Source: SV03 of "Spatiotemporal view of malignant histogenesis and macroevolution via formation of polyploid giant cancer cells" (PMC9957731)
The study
The authors grow organoids from patient-derived human high-grade serous carcinoma (line MDA-HGSC-2414) and follow membranes, nuclei, spindles and cell cycle for days by time-lapse imaging, to learn how polyploid giant cancer cells behave as organoids develop.

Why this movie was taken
It follows nuclei of individual cells over several days. No drug treatment is mentioned. Section 1 (3D Matrigel): H2B-mCherry marks chromatin (magenta), LCK-GFP the cell membrane (grey). Panels: phase contrast plus H2B (top left), LCK-GFP plus H2B (top right), colour-coded LCK-GFP (bottom left), colour-coded H2B (bottom right). A red arrowhead marks touching cells. Section 2 (cells on a flat slide): H2B-mCherry (red or magenta) and α-tubulin-GFP (green; microtubules and spindles), with phase contrast plus H2B, merge, colour-coded tubulin and colour-coded H2B in the same positions. Colour scales show intensity, 0 to 65535. Clock is h:min:s; the sections are separate recordings, so it probably restarts. Scale bars 50 µm.

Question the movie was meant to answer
How do the number, shape and size of the nuclei, and the cells containing them, change over days, and what do chromosomes and spindles do?

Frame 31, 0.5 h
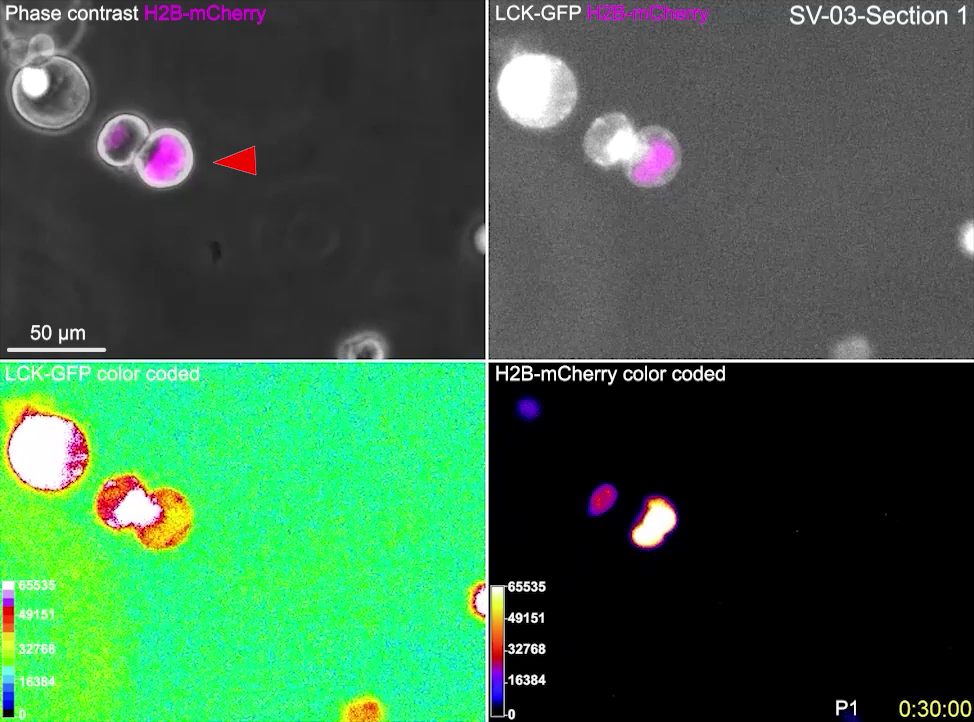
These are human high-grade serous carcinoma cells at the start of organoid growth, held in Matrigel as rounded single cells and a touching pair. In a normal cycle, a cell copies its DNA once, a bipolar spindle separates the chromosomes, and cytokinesis gives each daughter one nucleus. Work in other tumour cells shows that giant polyploid cells arise when this coupling fails, through endoreplication, mitotic slippage, failed cytokinesis or cell fusion. H2B-mCherry marks chromatin and LCK-GFP the membrane, so following both for days can show which route operates here and whether large nuclei later divide or fragment.

At 30 minutes the arrowed pair are pressed together, each roughly 25–30 µm across. One holds a small, oval, weakly labelled nucleus; its partner holds a much larger, two-lobed chromatin mass, which could be one lobed nucleus or two overlapping ones. Neither shows obvious condensed mitotic chromosomes, so both are probably in interphase, although saturation hides detail in the brighter one. H2B brightness also depends on reporter expression, so it does not measure ploidy. LCK-GFP is concentrated around the contact, extending into the dimmer-nucleus cell, consistent with apposed or internal membranes. The two outlines remain distinct, so fusion is not shown.

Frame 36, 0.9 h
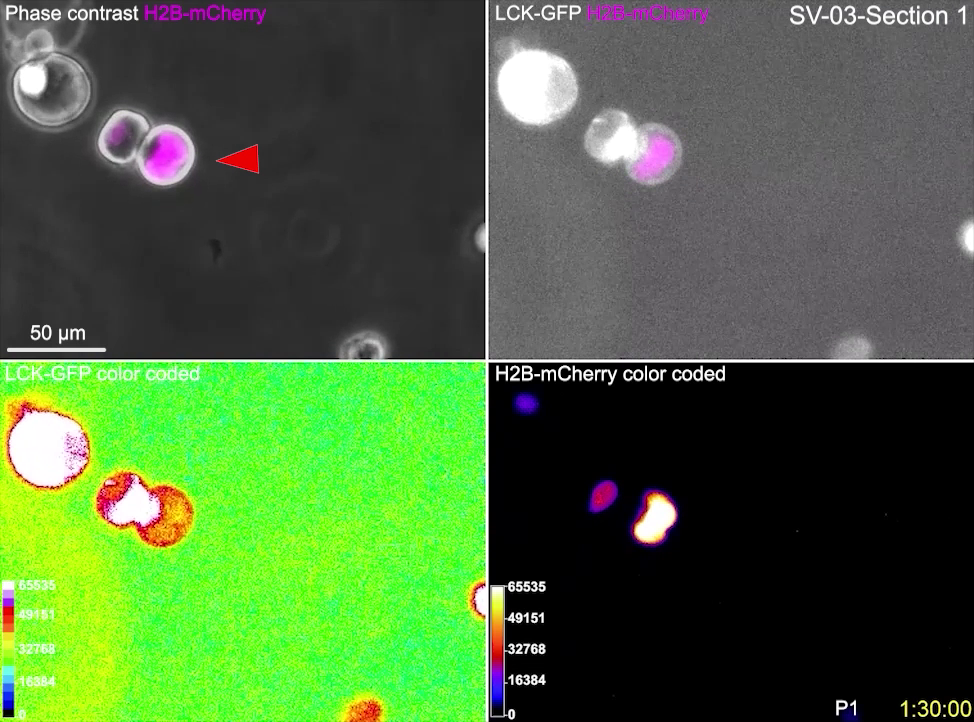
Both cells of the pair appear to remain in interphase. By the frame's clock (1:30) an hour has passed, and each still holds the same chromatin body: a small oval nucleus in one, the large notched mass in the other. Anaphase chromosomes separate within minutes, so a two-lobed mass that keeps its shape and spacing for an hour is unlikely to be a division in progress. A stably lobed nucleus or two adjoining nuclei fit better, though saturation cannot rule out a prolonged mitotic arrest.

The smaller-nucleus cell has changed slightly, from round to more square-sided, while its partner stays spherical. This probably reflects cortical actomyosin tension or adhesion at the contact. Its LCK-GFP-rich region has also shifted modestly within the cell beside the contact, perhaps through membrane rearrangement or slight rotation. The slight overall GFP rise is shared by the background, so it does not show new reporter synthesis. The cleft between the cells persists, with no sign of fusion.

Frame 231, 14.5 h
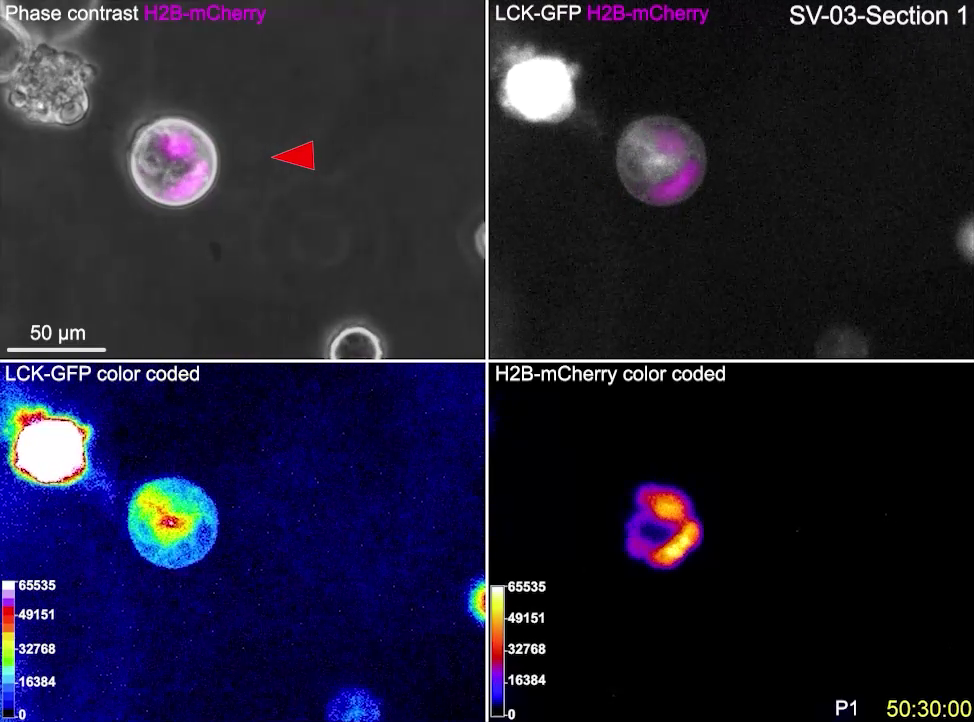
The pair becomes one giant, lobed or multinucleate cell through a small-cell mitosis, a merging of outlines and then a failed multipolar division. At 7:30 on the frame's clock the smaller cell's H2B-mCherry forms a narrow metaphase plate; by 8:30 two small nuclei lie about 15 µm apart. No furrow is seen, so this cell is probably binucleate. It then sinks against its partner, and one outline about 39 µm across remains by 21:30, with LCK-GFP lines inside. Mitosis drives some cells into their neighbours by entosis elsewhere (PMC5505699), so enclosure is plausible, but fusion or stacking in depth is not excluded.

The giant then enters mitosis. At 35:30–36:30 its bright chromatin condenses into one jagged mass and the LCK-GFP-rich patch largely disperses. At 37:30 the cortex pinches into at least three lobes with branched chromatin between and within them, as in a multipolar anaphase. By 38:30 most lobes have regressed, leaving one body and a bulge with a dim nucleus, which sinks out of view by about 45:30. Failed cytokinesis probably returns several chromatin sets to one cell: H2B-mCherry re-forms as a lobed crescent around regathered LCK-GFP. The Golgi also disperses and regathers in mitosis (PMC8215223), so much of that patch is probably endomembrane. The cell reaches about 44 µm. A nearby cell turns granular and blebbed, probably dying.

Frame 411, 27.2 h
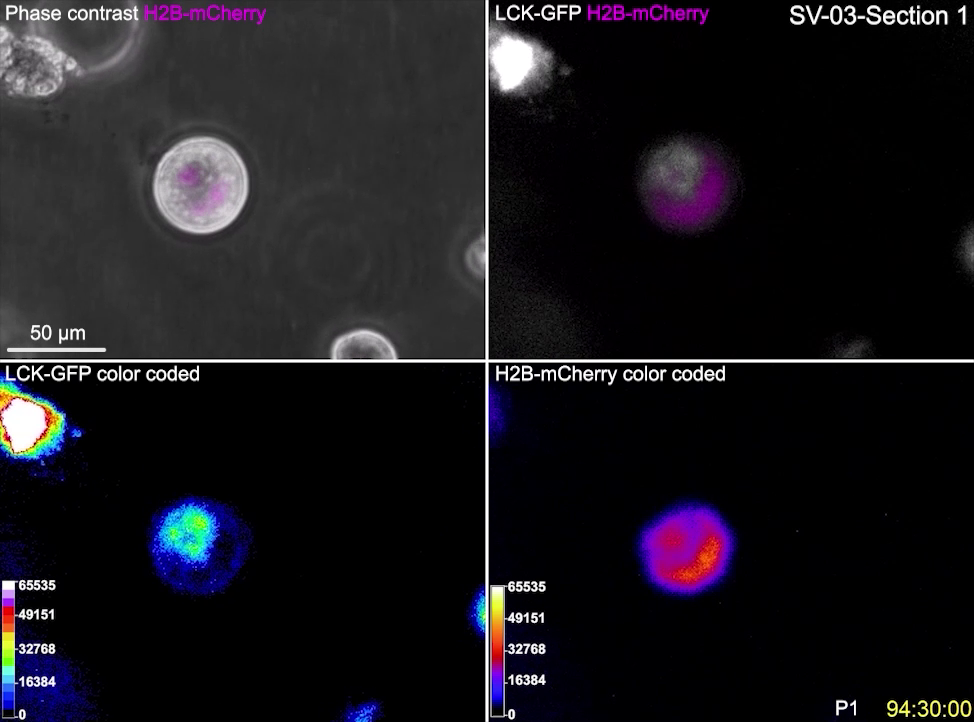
The giant cell attempts another multipolar mitosis and again stays one body. At 70:30 on the frame's clock, about 35 hours after the previous condensation, its H2B-mCherry gathers into a bright, pointed mass and LCK-GFP spreads through the cell. At 71:30 the chromatin lies in a branched central mass plus about five separate clusters while the cortex becomes notched, as expected if several spindle poles pull chromosomes apart and furrows begin. By 72:30 the notches are regressing and LCK-GFP regathers between chromatin lobes, and by 73:30 the cell is round. Chromosomes are therefore separated, but into many groups that no completed furrow partitions.

Afterwards H2B-mCherry spreads in several bands and lobes that reach close to the cell edge by 80:30, which fits several decondensing nuclei around a crowded interior better than leakage. The cell widens from about 44 to 47.5 µm before this mitosis and only to about 48.6 µm by 94:30, so most growth precedes it.

The LCK-GFP-rich region largely disperses at 70:30–71:30 and returns, as Golgi and endosomes would. It is therefore unlikely to be simply one intact enclosed cell. A faint focus beside dim chromatin persists at 71:30, so a smaller enclosed compartment remains possible. By 94:30 the region is again compact and cradled by crescent chromatin.

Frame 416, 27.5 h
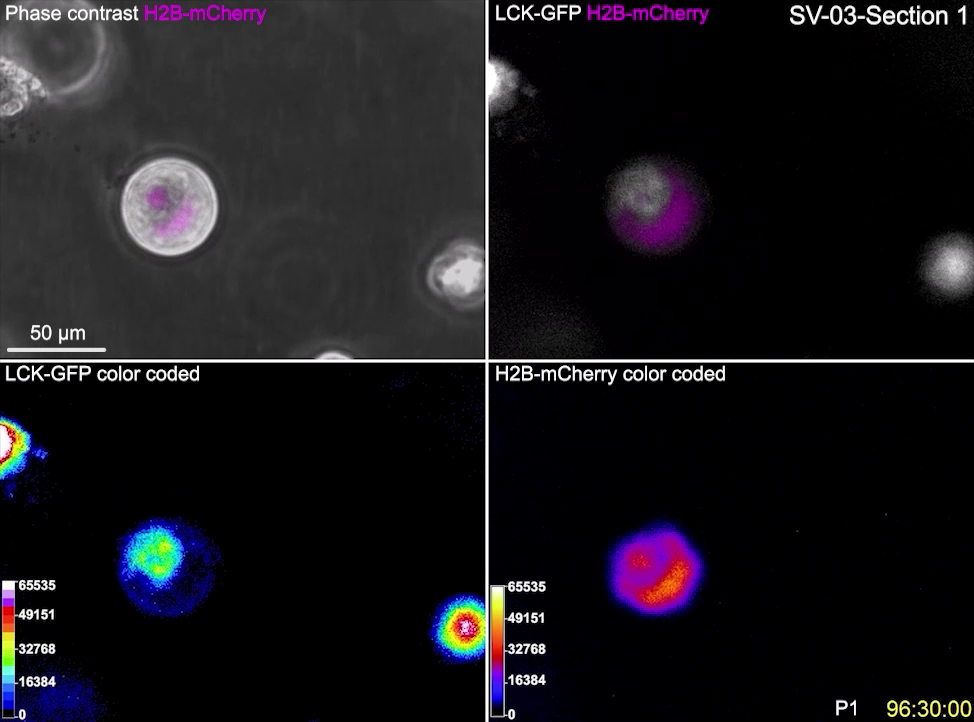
The giant cell stays in interphase from 94:30 to 96:30 on the frame's clock. It remains one round body about 49 µm across, with no furrow, metaphase plate or separating chromosomes. The neighbouring cells shift together with it, so this is movement of the field or gel, not migration.

The internal arrangement also holds. A smaller H2B-mCherry body overlaps the LCK-GFP-rich region, while the larger chromatin mass curves around that region's edge. Crescent host nuclei are typical of entosis (PMC10907354), but here the LCK-GFP-rich region re-formed after the last mitosis, so nuclei arranged around a central cluster of Golgi and endosomes fit at least as well. Overlap in projection does not prove enclosure, and neither breakdown nor mixing of compartments is visible. H2B-mCherry still extends diffusely toward the cell edge, as expected if some of several nuclei lie out of focus.

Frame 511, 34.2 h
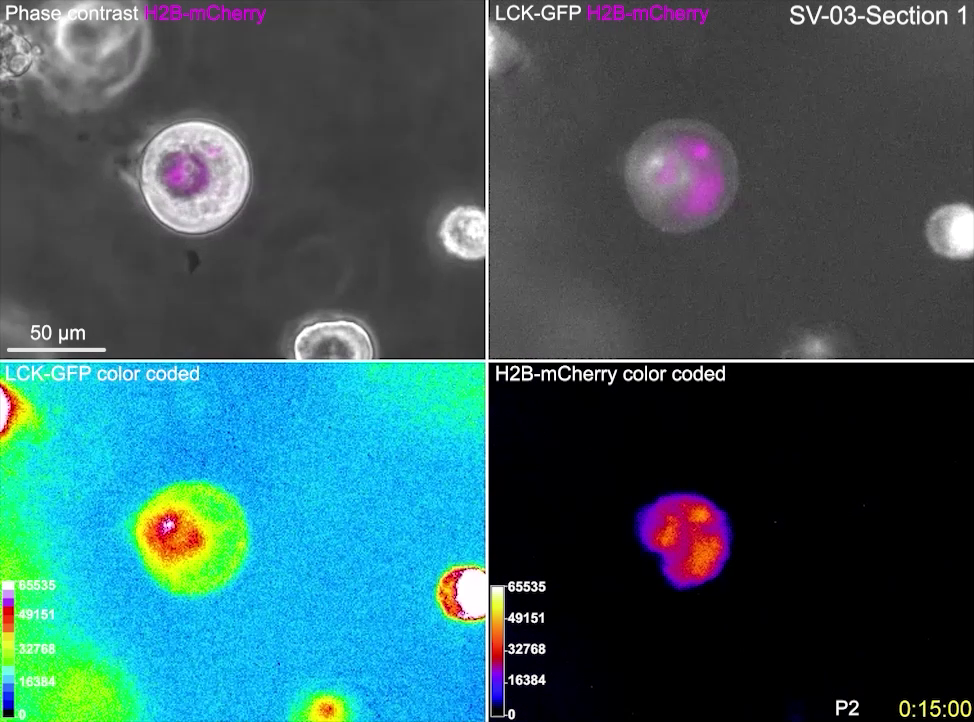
The giant cell grows, then passes through a further mitosis without dividing. It widens from about 49 µm at 96:30 to 53 µm by 112:30. At 113:30, about 43 hours after the previous condensation, its H2B-mCherry condenses into a bright mass with a dimmer lobe beside it, the outline becomes angular, and the LCK-GFP-rich region disperses apart from a small focus at the cell edge. This state holds at 114:30.

At 115:30 the cell elongates into an oval and the chromatin spreads into several peaks along it, suggesting an attempt at anaphase and cytokinesis. No completed furrow or separated daughter follows: by 116:30 the cell is rounding again. LCK-GFP now forms a mesh around GFP-poor zones, as expected if membranes regather around several re-forming nuclei. The result is again one multilobed or multinucleate interphase cell, so slippage or failed multipolar segregation is likely; without a spindle marker they cannot be separated.

The LCK-GFP focus that did not disperse could be a separate, perhaps enclosed, compartment or locally folded surface membrane. The clock restarts here in part P2, with the cell about 55 µm across, so the intervening time is unknown. The whole-field GFP rise reflects changed acquisition, not reporter synthesis.

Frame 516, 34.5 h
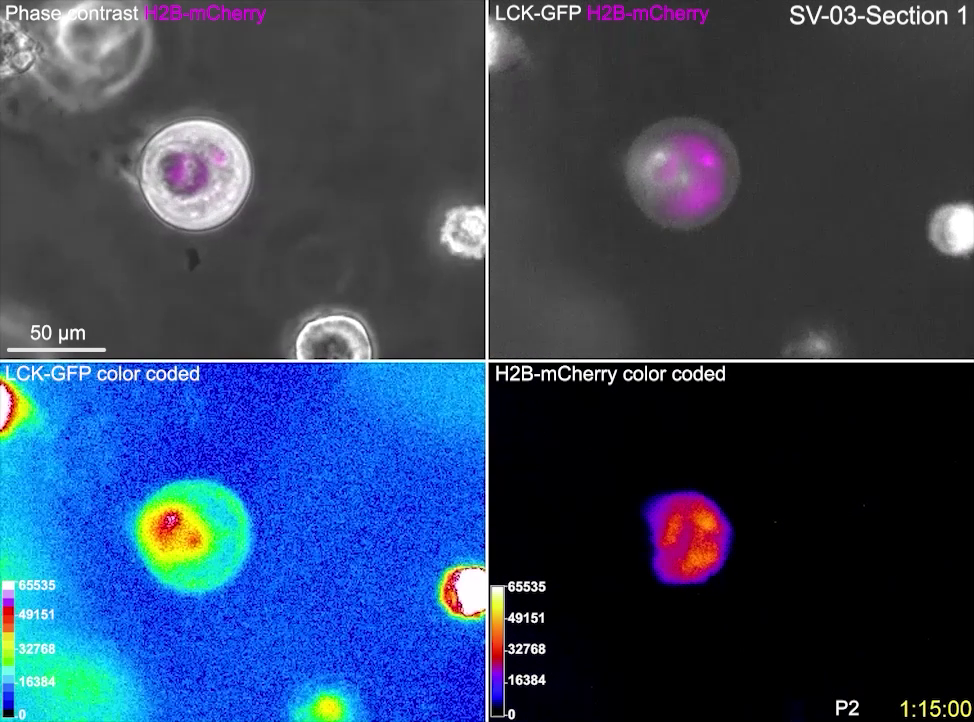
The giant cell stays a single body about 55 µm across and does not divide in this hour, but its nuclear lobes shift inside it. By the frame's clock (0:15 to 1:15), the H2B-mCherry lobe overlapping the LCK-GFP-rich region moves roughly 3–4 µm toward the other two, and the notch beside it becomes shallower. Three chromatin peaks persist at broadly similar brightness, without a metaphase plate or progressive separation, so an interphase cell with a multilobed nucleus or several nuclei still fits best. Cytoskeletal forces on the nuclei could move the lobe, as could slight rotation of the cell's contents.

The LCK-GFP-rich region stays in place while the lobe shifts. This weakens the idea that the lobe is the nucleus of an enclosed cell fixed within that compartment, but a nucleus moving inside it remains possible. GFP falls in the background too, so membrane loss is not shown. A neighbouring cell's smooth outline becomes knobbly, probably from cortical blebbing; death cannot be inferred yet.

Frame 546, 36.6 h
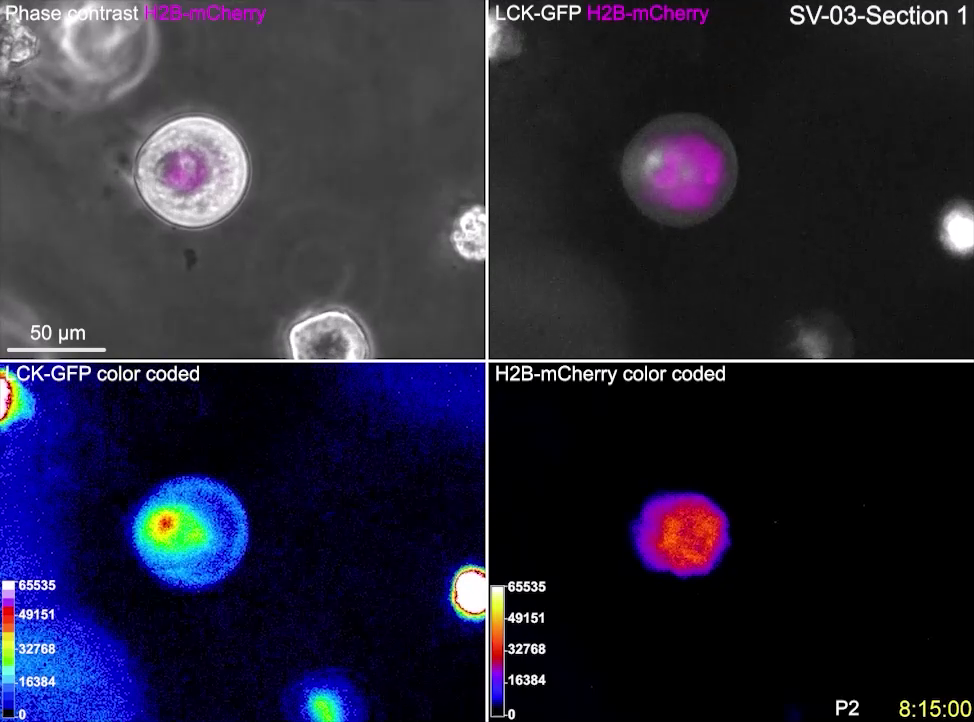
The giant cell remains one undivided body about 56 µm across, so the growth seen earlier has levelled off while its nuclear contents regroup. Over seven hours by the frame's clock, the notch in the H2B-mCherry mass persists until about 4:15, breaks into shallow scallops and is nearly filled by 8:15. The separate peaks blend into a broad, mottled centre, with a dimmer shoulder extending over the LCK-GFP-rich region. No plate or separating sets appear in hourly views, so clustering and overlap of interphase lobes or nuclei, perhaps with some rotation, is likelier than division; projection cannot show whether they merged.

LCK-GFP narrows from two peaks toward one, which could mean membrane compaction or tilting. Most of the overall dimming matches the falling background. This exposes a GFP-poor crescent overlapping chromatin, as expected where nuclei exclude membrane. The compartment persists, still leaving fusion versus enclosure open.

A rounded neighbour becomes angular, probably through cortical tension or adhesion.

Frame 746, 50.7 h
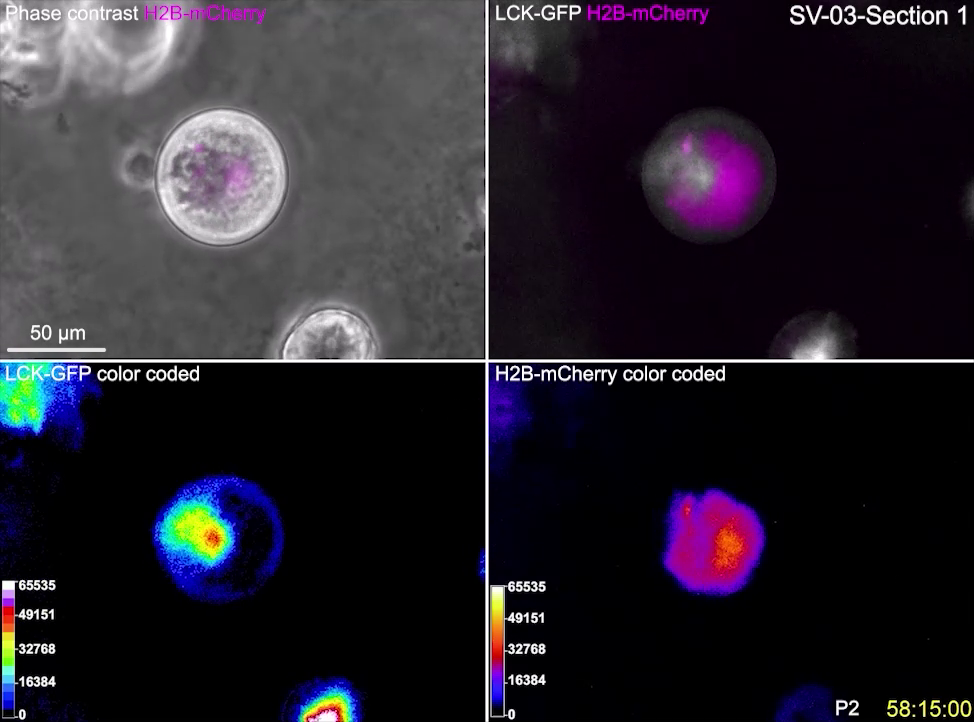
The giant cell resumes enlarging in interphase, so the earlier plateau was only a pause. Over 50 hours by the frame's clock it widens from about 56 to 66 µm, mostly after 42:15. That is well over half again the volume if spherical, through biosynthesis, water uptake or both. Across the hourly record it shows no condensed chromosomes and no dispersal of LCK-GFP like that in its earlier mitoses, so this is growth between mitoses.

Its interior becomes more polarised. LCK-GFP concentrates on one side, while H2B-mCherry occupies the other, where GFP is low, as expected if enlarged nuclei exclude membrane. GFP peaks strongly at 42:15, spreads by 50:15, then refocuses toward the cell centre, suggesting membrane remodelling or movement in depth. Coarser texture there could reflect vesicles, lysosomes or a degrading enclosed cell.

By 58:15 a cleft separates a small H2B-mCherry focus from the main mass. It could be a nuclear lobe, a micronucleus or the nucleus of an enclosed cell.

A small rounded body beside the cell shows no clear H2B-mCherry, so it may be a bleb or debris, not a demonstrated daughter.

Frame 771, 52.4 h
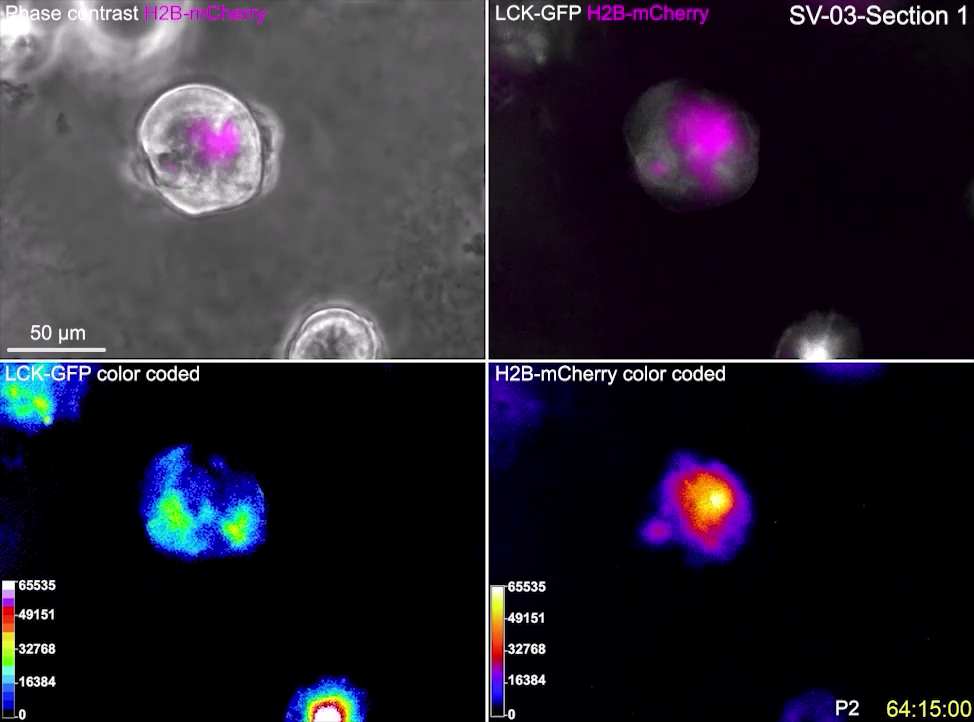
The giant cell enters mitosis again and leaves it as one main cell. At 59:15 on the clock its H2B-mCherry mass turns clumpy, and by 60:15 to 62:15 it is a jagged, star-shaped cluster of condensed chromosomes. LCK-GFP meanwhile spreads through the cell and the dark nuclear zone fills in, as in its earlier mitoses, when the nuclear envelope breaks down and Golgi and endosomes disperse.

At 63:15 the chromatin opens into several arms and pieces while the cortex bulges on several sides, as expected of multipolar anaphase with incomplete furrows. By 64:15 the main chromatin is one smoother mass and LCK-GFP regroups into patches around a GFP-poor zone, suggesting decondensation and a re-forming envelope. Failed multipolar segregation is therefore likelier than slippage, and leaves most of the chromatin in one cell.

The small H2B-mCherry body behaves differently. At 60:15–61:15 it sits inside a rounded, phase-visible compartment ringed by LCK-GFP that does not disperse with the rest, and at 63:15 it lies in a bulge protruding from the surface. A membrane-bounded compartment that ignores its host's mitosis favours an enclosed cell or its remnant, though a large micronucleus beside folded membrane remains possible.

